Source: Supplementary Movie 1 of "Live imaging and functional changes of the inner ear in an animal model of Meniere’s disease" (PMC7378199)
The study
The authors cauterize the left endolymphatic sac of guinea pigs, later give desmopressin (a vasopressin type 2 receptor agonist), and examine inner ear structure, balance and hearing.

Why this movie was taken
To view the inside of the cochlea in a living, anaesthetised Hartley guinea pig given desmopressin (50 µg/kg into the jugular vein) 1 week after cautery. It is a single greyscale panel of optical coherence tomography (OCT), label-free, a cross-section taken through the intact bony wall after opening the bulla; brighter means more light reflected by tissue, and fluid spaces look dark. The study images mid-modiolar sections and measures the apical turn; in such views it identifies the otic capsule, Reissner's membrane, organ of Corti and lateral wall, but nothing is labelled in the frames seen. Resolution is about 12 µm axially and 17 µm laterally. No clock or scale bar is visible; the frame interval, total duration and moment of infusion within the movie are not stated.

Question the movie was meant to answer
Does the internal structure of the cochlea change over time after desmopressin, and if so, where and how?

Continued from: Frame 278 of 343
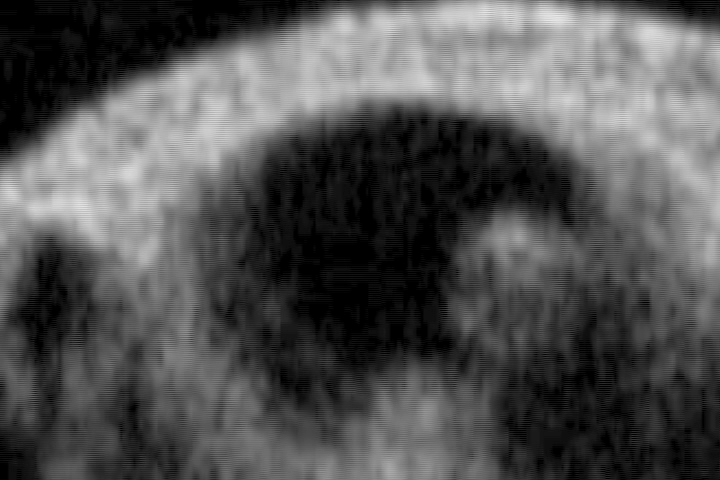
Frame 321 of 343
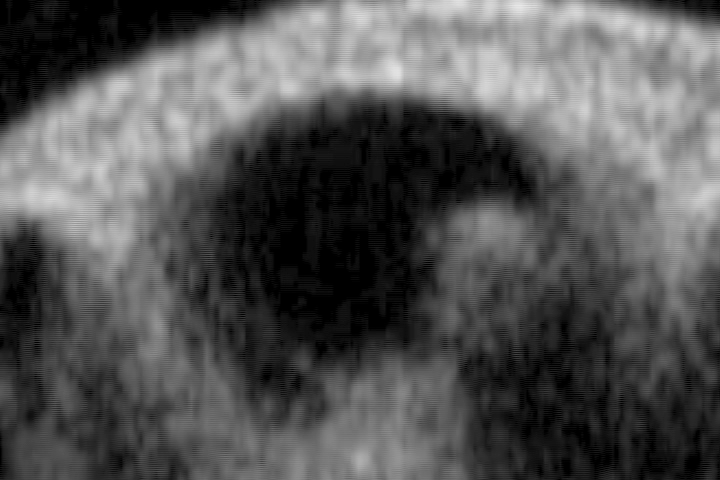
The endolymph now appears to hold a new, larger volume. The otic capsule, probable organ of Corti and presumed modiolar tissue rise together by about frame 284. They then hold nearly the same depth with a slow sideways drift, and the bone pattern stays recognisable. Over these frames the border of the dark endolymph space barely moves relative to the bone, so expansion has slowed or stopped here.

The upper two-thirds of that border now lie against the hazy tissue that used to flank the presumed scala vestibuli, and its outline is convex that way. The probable Reissner's membrane cannot be told apart from the haze there; only a few patches show near the floor. With a stable slice it kept returning earlier, so I would not put its loss down to flicker alone. It has probably been pushed close to the haze and turned nearly along the beam, which would weaken its reflection. Some of that haze was present from the start, and a less favourable section through the membrane could add to the effect.

The organ of Corti's crest broadens but keeps its distance from the bone. Endolymph gain has thus displaced the membrane far more than the sensory epithelium, as far as this resolution shows.

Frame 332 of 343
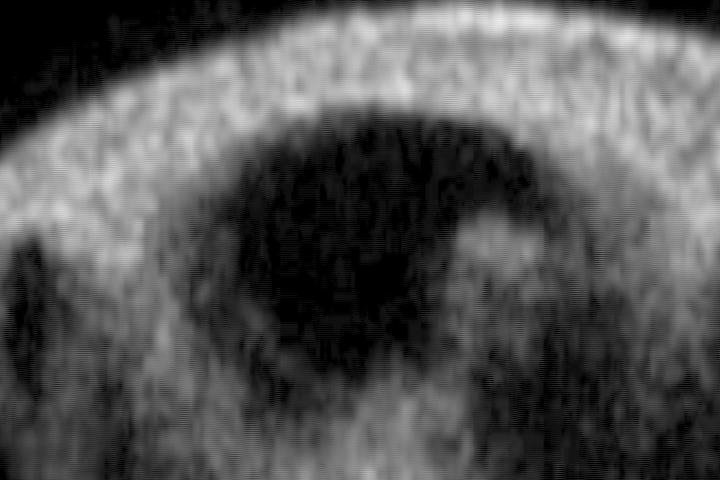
Scala media shows no new volume gain; the whole cochlea sinks again, slowly up to about frame 330 and then faster. The otic capsule, probable organ of Corti and presumed modiolar tissue move deeper by similar amounts while the bone pattern stays partly recognisable, so settling or probe movement explains this better than water entry.

The probable Reissner's membrane is partly recovered by now as faint oblique patches in the lower part of the duct. They have a narrow dark gap, probably perilymph, on the side facing the presumed scala vestibuli. If the patches are the membrane, it is not pressed against the hazy tissue here near the limbus, even though higher up the border of the dark endolymph space still reaches the haze. A sheet held at the limbus and pushed out above it would take that shape. The changed slice still prevents an exact comparison with its early course.

The organ of Corti's crest turns uneven and flat-topped, within its earlier flicker, while keeping its distance from the bone, so supporting-cell swelling is not indicated.

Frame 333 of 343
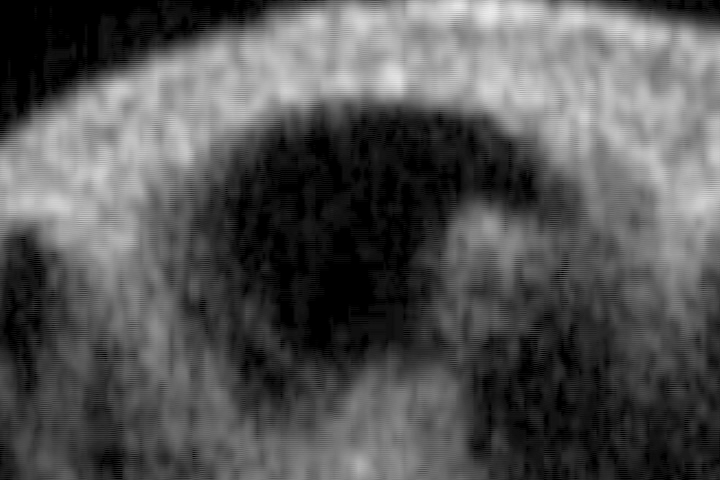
Endolymph volume shows no resolvable change in this single step, because the cochlea has moved as a whole. The sinking of the last interval partly reverses, as the otic capsule, the probable organ of Corti and the presumed modiolar tissue all rise by roughly similar amounts. The bone pattern remains recognisable, with a slight sideways shift. Such a quick reversal fits breathing, head or probe movement; V2-driven water entry would probably build slowly and would not carry the bone.

The faint lower patches attributed to Reissner's membrane are weaker but appear to have risen with the bone. The dark gap facing the presumed scala vestibuli is still present, so the membrane, if this is it, is not pressed against the hazy tissue there. Its upper part stays untraceable as a separate strand, and one frame is too noisy to refine the bowed border seen over the preceding frames.

The organ of Corti loses its flat top for a narrower, sloping crest, again too fast for supporting-cell swelling.

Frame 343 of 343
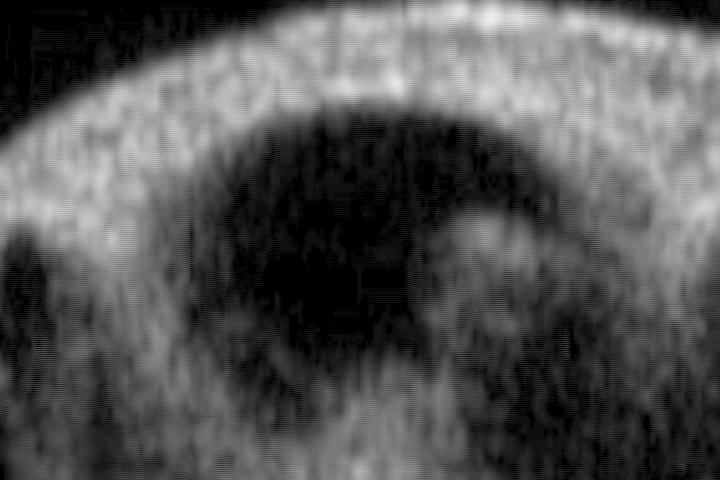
The endolymph still fills more of this turn than at the start, and nothing expands further within these last frames. The otic capsule and the probable organ of Corti settle slightly deeper by similar amounts, and the bone pattern stays recognisable, so this is tissue or probe movement and not fluid entry. Measured against the bone, the dark endolymph space in view is roughly a third larger in area than in the opening frames.

Near the floor, patches of the probable Reissner's membrane are clearer by frames 341–343 and hold nearly the same place. They slope shallowly and do not point back toward the original attachment beneath the capsule. They continue instead into the convex border of the dark space, which reaches the haze higher up and leaves only a narrow perilymph gap behind the lower part. That is the shape expected of hydrops after desmopressin. A different slice could contribute, and V2 or aquaporin-2 activity is not shown.

The organ of Corti ends rounded, its distance from the bone essentially unchanged. Hydrops is therefore the likeliest reading here, with the membrane still appearing to separate the two fluids.

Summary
Stria vascularis keeps endolymph rich in potassium, and thin, compliant Reissner's membrane separates it from perilymph. With the endolymphatic sac cauterized, extra endolymph should push that membrane into scala vestibuli.

The probable membrane runs nearly straight from beneath the capsule to the presumed limbus and, measured against the bone, stays close to that course until about frame 90. From about frame 100 to frame 179 it drifts toward the presumed scala vestibuli by about a quarter of the clear perilymph width. It remains straight, and the slice changes little. At frame 180 it lies about a third of that width further, but the slice changes in the same step. Within the new slice it bows gradually until about frame 275. From frame 278 its border is steady: convex, against the hazy tissue higher up, with a narrow perilymph gap near the limbus. The dark endolymph space in view ends roughly a third larger in area. The organ of Corti keeps its distance from the capsule throughout. Endolymph gain, that is developing hydrops, is the likeliest reading.

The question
Yes, probably. The internal structure changes at Reissner's membrane, which moves into scala vestibuli and enlarges scala media at perilymph's expense. Frames 1, 171, 180, 223 and 343 show this best. The capsule, organ of Corti and presumed limbus show no matching displacement, and no break in the partition is seen, although a small one could escape OCT. Whole-cochlea movement does not explain the shift: early and late frames at the same depth differ, and the membrane did not move back when the cochlea returned to that depth near frame 244.

The step at frame 180 may combine real displacement, a new slice and skipped time. Without infusion time, clock or an untreated OCT movie, no rate can be given and the change cannot be tied to desmopressin, V2 receptors or aquaporin-2. Other work supports the inference: control mice imaged by OCT kept the membrane still [PMC8602199], and repeated desmopressin produces hydrops in guinea pigs [PMC10165185].

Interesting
1. The organ of Corti keeps its distance from the capsule while the membrane moves far. Reissner's membrane may take up added endolymph because it is more compliant than the basilar membrane. Others propose that hydrops also pushes the reticular lamina toward the basilar membrane [PMC5513905]; any such shift here is small at this resolution. Moderately sure; vibrometry with position tracking during controlled endolymph injection would test it.

2. Reissner's membrane becomes harder to see as it is displaced. Bowing turns its upper part nearly along the beam, and stretching could thin its two cell layers; a new slice is also possible. Low confidence on which dominates; volume scans at several beam angles, followed by histology, would separate these.

3. The membrane drifts, steps at frame 180, drifts again and then holds steady. Endolymph entry may slow as the stretched membrane nears the wall of scala vestibuli, or outflow may catch up. Low confidence, because the step coincides with a new slice; timed volume scans at a fixed position, with saline controls and endolymph pressure, would test it.

